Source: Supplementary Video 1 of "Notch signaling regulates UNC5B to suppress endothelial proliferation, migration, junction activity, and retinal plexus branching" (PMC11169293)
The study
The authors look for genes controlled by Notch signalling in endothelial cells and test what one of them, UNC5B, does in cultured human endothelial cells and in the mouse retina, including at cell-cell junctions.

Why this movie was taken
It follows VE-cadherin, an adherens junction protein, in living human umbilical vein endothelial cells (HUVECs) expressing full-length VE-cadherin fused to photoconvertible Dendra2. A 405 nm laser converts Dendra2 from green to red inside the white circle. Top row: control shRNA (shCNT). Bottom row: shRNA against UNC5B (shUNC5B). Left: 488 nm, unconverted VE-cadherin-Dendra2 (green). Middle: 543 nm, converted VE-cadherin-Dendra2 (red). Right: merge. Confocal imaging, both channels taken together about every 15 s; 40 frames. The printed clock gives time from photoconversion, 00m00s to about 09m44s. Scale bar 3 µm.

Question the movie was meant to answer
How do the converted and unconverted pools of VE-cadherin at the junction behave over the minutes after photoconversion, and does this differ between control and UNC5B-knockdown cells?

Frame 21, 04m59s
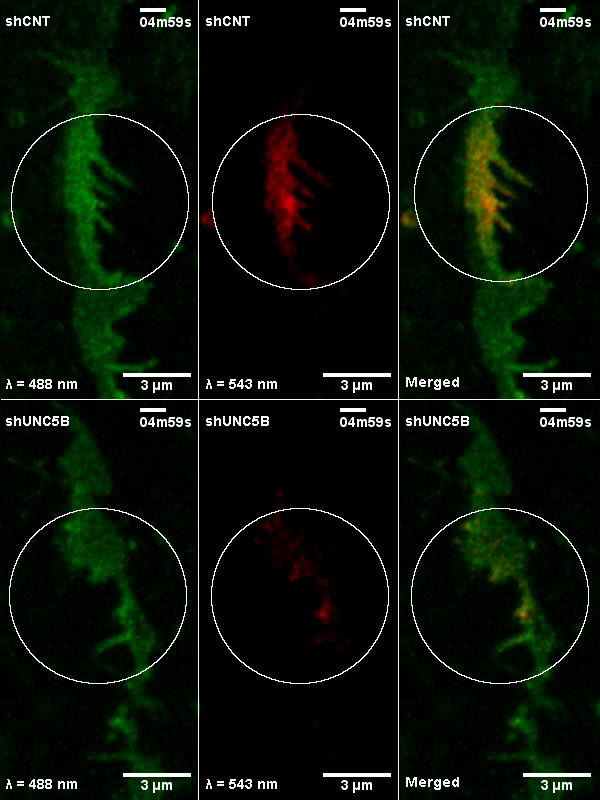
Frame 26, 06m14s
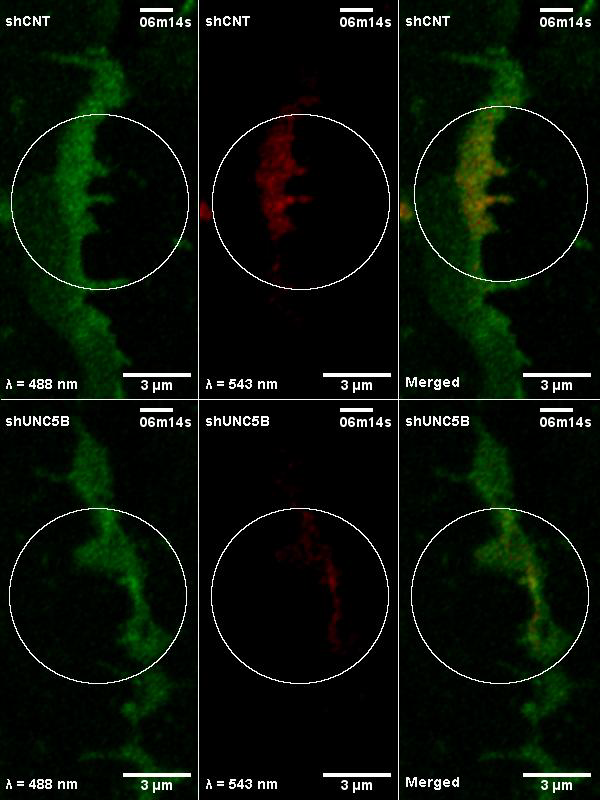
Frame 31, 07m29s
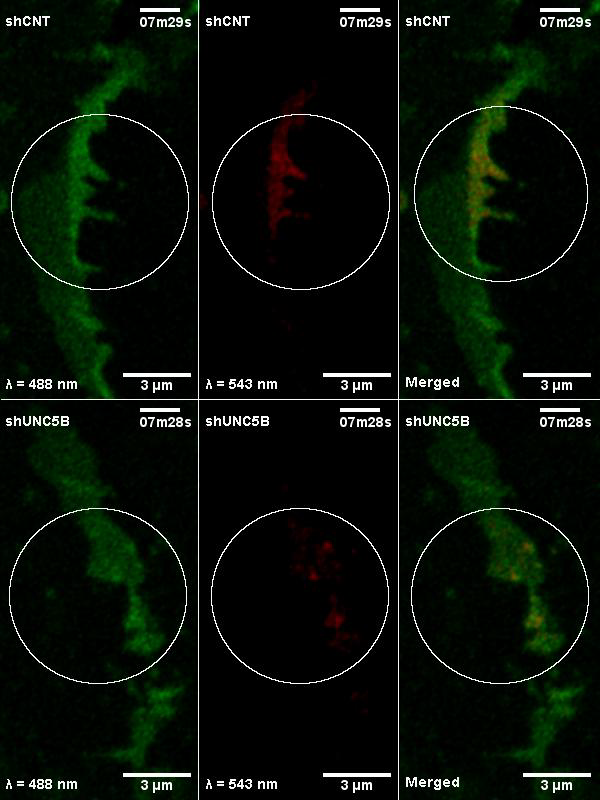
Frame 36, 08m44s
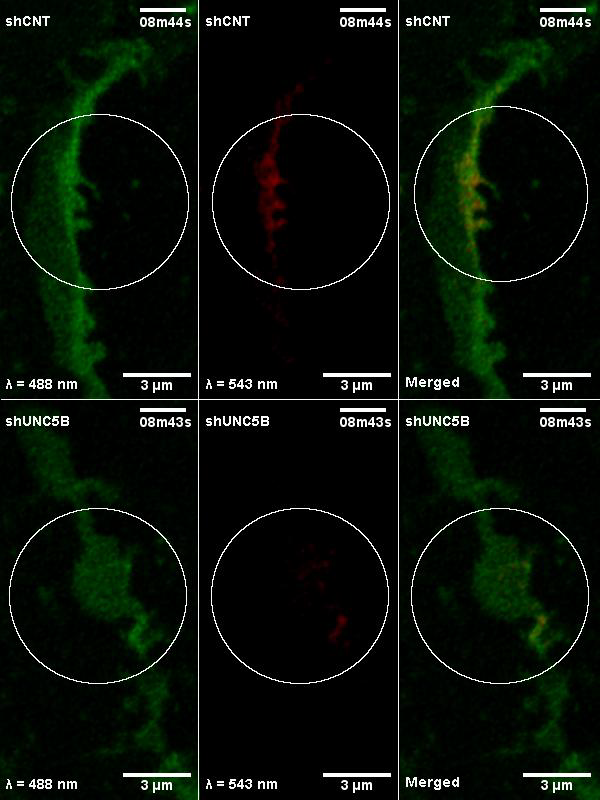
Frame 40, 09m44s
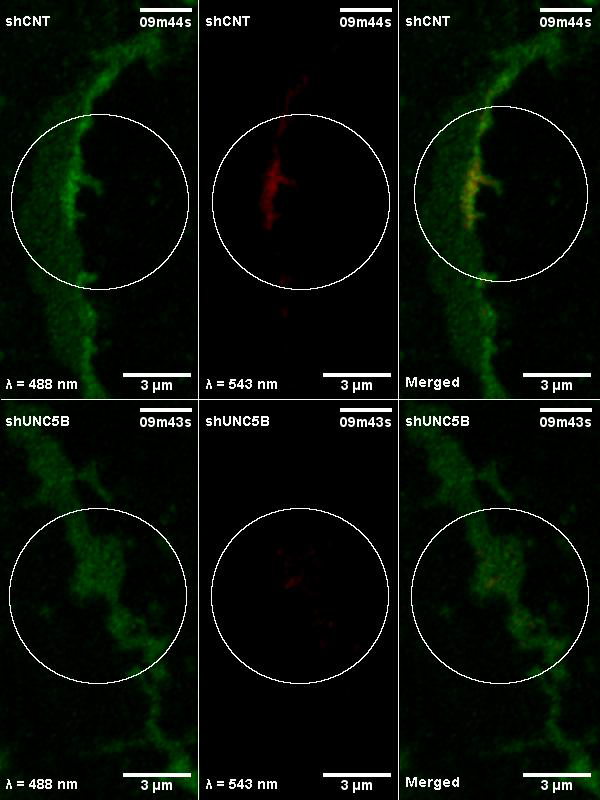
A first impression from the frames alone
Marked VE-cadherin stays in the older contact and hardly enters the touching new overlap for over four minutes. Seen: from about 05m14s a dim sheet spreads directly beside the marked contact. It stays almost wholly unconverted to the end, while the narrow contact and its fibres keep converted signal and only faint converted tails run lengthwise. Known: freely diffusing membrane protein would be expected to cross about a micrometre within minutes, whereas trans-bound, catenin-coupled cadherin is slowed. Inference: the old contact and the new overlap behave as two VE-cadherin compartments with a boundary at the contact line. The sheet may be filled from the unconverted contact below rather than from its immediate neighbour. Low signal in the sheet could hide some converted protein.

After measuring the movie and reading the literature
Marked junction protein hardly seen in spreading sheet
In one control cell pair, a dim sheet of VE-cadherin spread beside a contact whose VE-cadherin had been marked red and showed almost no red, but the red display cuts off at about the sheet's brightness, so the movie cannot tell a real boundary from slow release and dilution.

What decides this finding is missing: unclipped red data, an uncoupled membrane protein and an actin label. The movie holds one such sheet in one control cell pair.

The sheet is real. From about 05m29s it appears opposite the fibres, beside the unconverted plaque under the circle, and climbs along the contact. It is about twice as bright as the two cells' diffuse signals added, which fits an overlap enriched in VE-cadherin. Red in it is close to zero in 17 of 17 frames from 24 to 40, against 48-89 in the contact. Newly covered pixels, chosen without regard to red, were almost free of red in 5 of 6 sampled control frames; the sixth had weak red. Panels are registered and frames are not repeated.

The meaning is limited by the display. In the late contact, red reaches zero at a green value of 28-30, the sheet's own brightness. Simulated sheets mixed equally with the contact should still show red in about half or more of their pixels, which is not seen. Sheets at half the contact's ratio, and in the most permissive setting even three quarters, come close to the observation. So the sheet is probably poorer in marked protein than the contact, but "almost wholly unconverted" is not shown.

Several results speak against a boundary. Within 0.7 um of the contact, red at matched green is equal to or a little below that on the fibre side, as blur alone could give. The contact loses most of its displayed red. In the knockdown row, new overlap of slightly greater brightness carries weak red in 6 of 9 sampled frames. My first knockdown measurements used a misplaced circle and are withdrawn.

No fence is needed. With slow release and free diffusion a neighbouring sheet has 0.07-0.43 of the contact's ratio for the diffusion values I think likely; slower diffusion or faster release gives 0.5-1.4, the upper part of which would have been seen. These constants are assumed, so this is an argument of sufficiency and not a test.

The paper's text and legends report only red loss in the zone; the images of Supplemental Fig. 4 could not be opened. Diffuse VE-cadherin in lamellipodia next to a persisting junction is published, as are freely diffusing VE-cadherin in new overlaps and slow exchange of bound cadherin. What remains is one modest example with marked protein.

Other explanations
(1) A real compartment boundary at the contact line. For: equal mixing disfavoured in all four injection settings. Against: no barrier needed in the model; no sharp step within 0.7 um; new overlap in the knockdown row often carries weak red; no uncoupled-protein control. About 10%.
(2) Mainly a display effect: the sheet carries up to 0.5-0.75 of the contact's ratio below the cut-off. For: cut-off at the sheet's brightness. Against: early flank at the same green showed red, though beside a redder contact. About 15-20% as the whole explanation; it contributes in any case.
(3) The sheet is a fold, thicker edge or focus change and not an overlap. For: no actin label. Against: sharp outline, continuity with the plaque below. About 10%; it concerns the nature of the sheet and can overlap with the others.

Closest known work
Nearest: PMC6119192 (opened), junction-based lamellipodia in zebrafish: diffuse VE-cadherin in the protrusion while the old junction persists with ZO1. Same: old junction beside a diffuse VE-cadherin sheet. Differs: its photoconversion marks F-actin, VE-cadherin pools are not marked.
PMC7815704 (opened), review: freely diffusing VE-cadherin forms plaques in JAIL overlaps, later clustered into junctions; no marked pool.
PMC5738342 (opened, passages): HUVEC JAIL and VE-cadherin plaques live; no cadherin photoconversion in the passages found.
PMC7411154 (opened, passages): Coronin 1B JAIL followed by VE-cadherin plaque; no marked pool.
PMC4947187 (opened): alpha-catenin-Dendra2 moves from front to trailing end of focal junctions while unconverted protein enters; nearest photoconversion work, along a junction and another protein.
PMC4728362 (opened): mobile and immobile E-cadherin in epithelial junctions (58.7% immobile), recovery slower than diffusion; no sheet.
Left as new: only one example in which the red-marked contact pool is not visibly shared with a sheet growing beside it.

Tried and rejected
My own error, corrected: in checks (control only, unaffected) and 35 I handled the two rows separately, and in checks the knockdown circle was placed about 52 px too low, so it took in the ring and unconverted membrane. All knockdown numbers from those calls are withdrawn, including the claim that equally dim knockdown patches are nearly red-free; a check replaces them (centre row 595.5, frame 1 red maximum 25, mean 0.29, so no ring).
Knockdown flat pixels at G 24-30 in a check still read R 0-4.5, but many lie outside converted patches, so they are not a clean control.
Registration: red panel is green shifted 201 px, 0 vertical, in five frames. Repeated or spliced frames: all frame differences non-zero.
Bleaching from the spot at the circle edge: unusable, region settles at 16 from the circle line.
Red-poor far-sheet pixels above G about 40 are partly noise peaks; not used. New-area test of a check excluded pixels near red; repeated without that exclusion in a check.

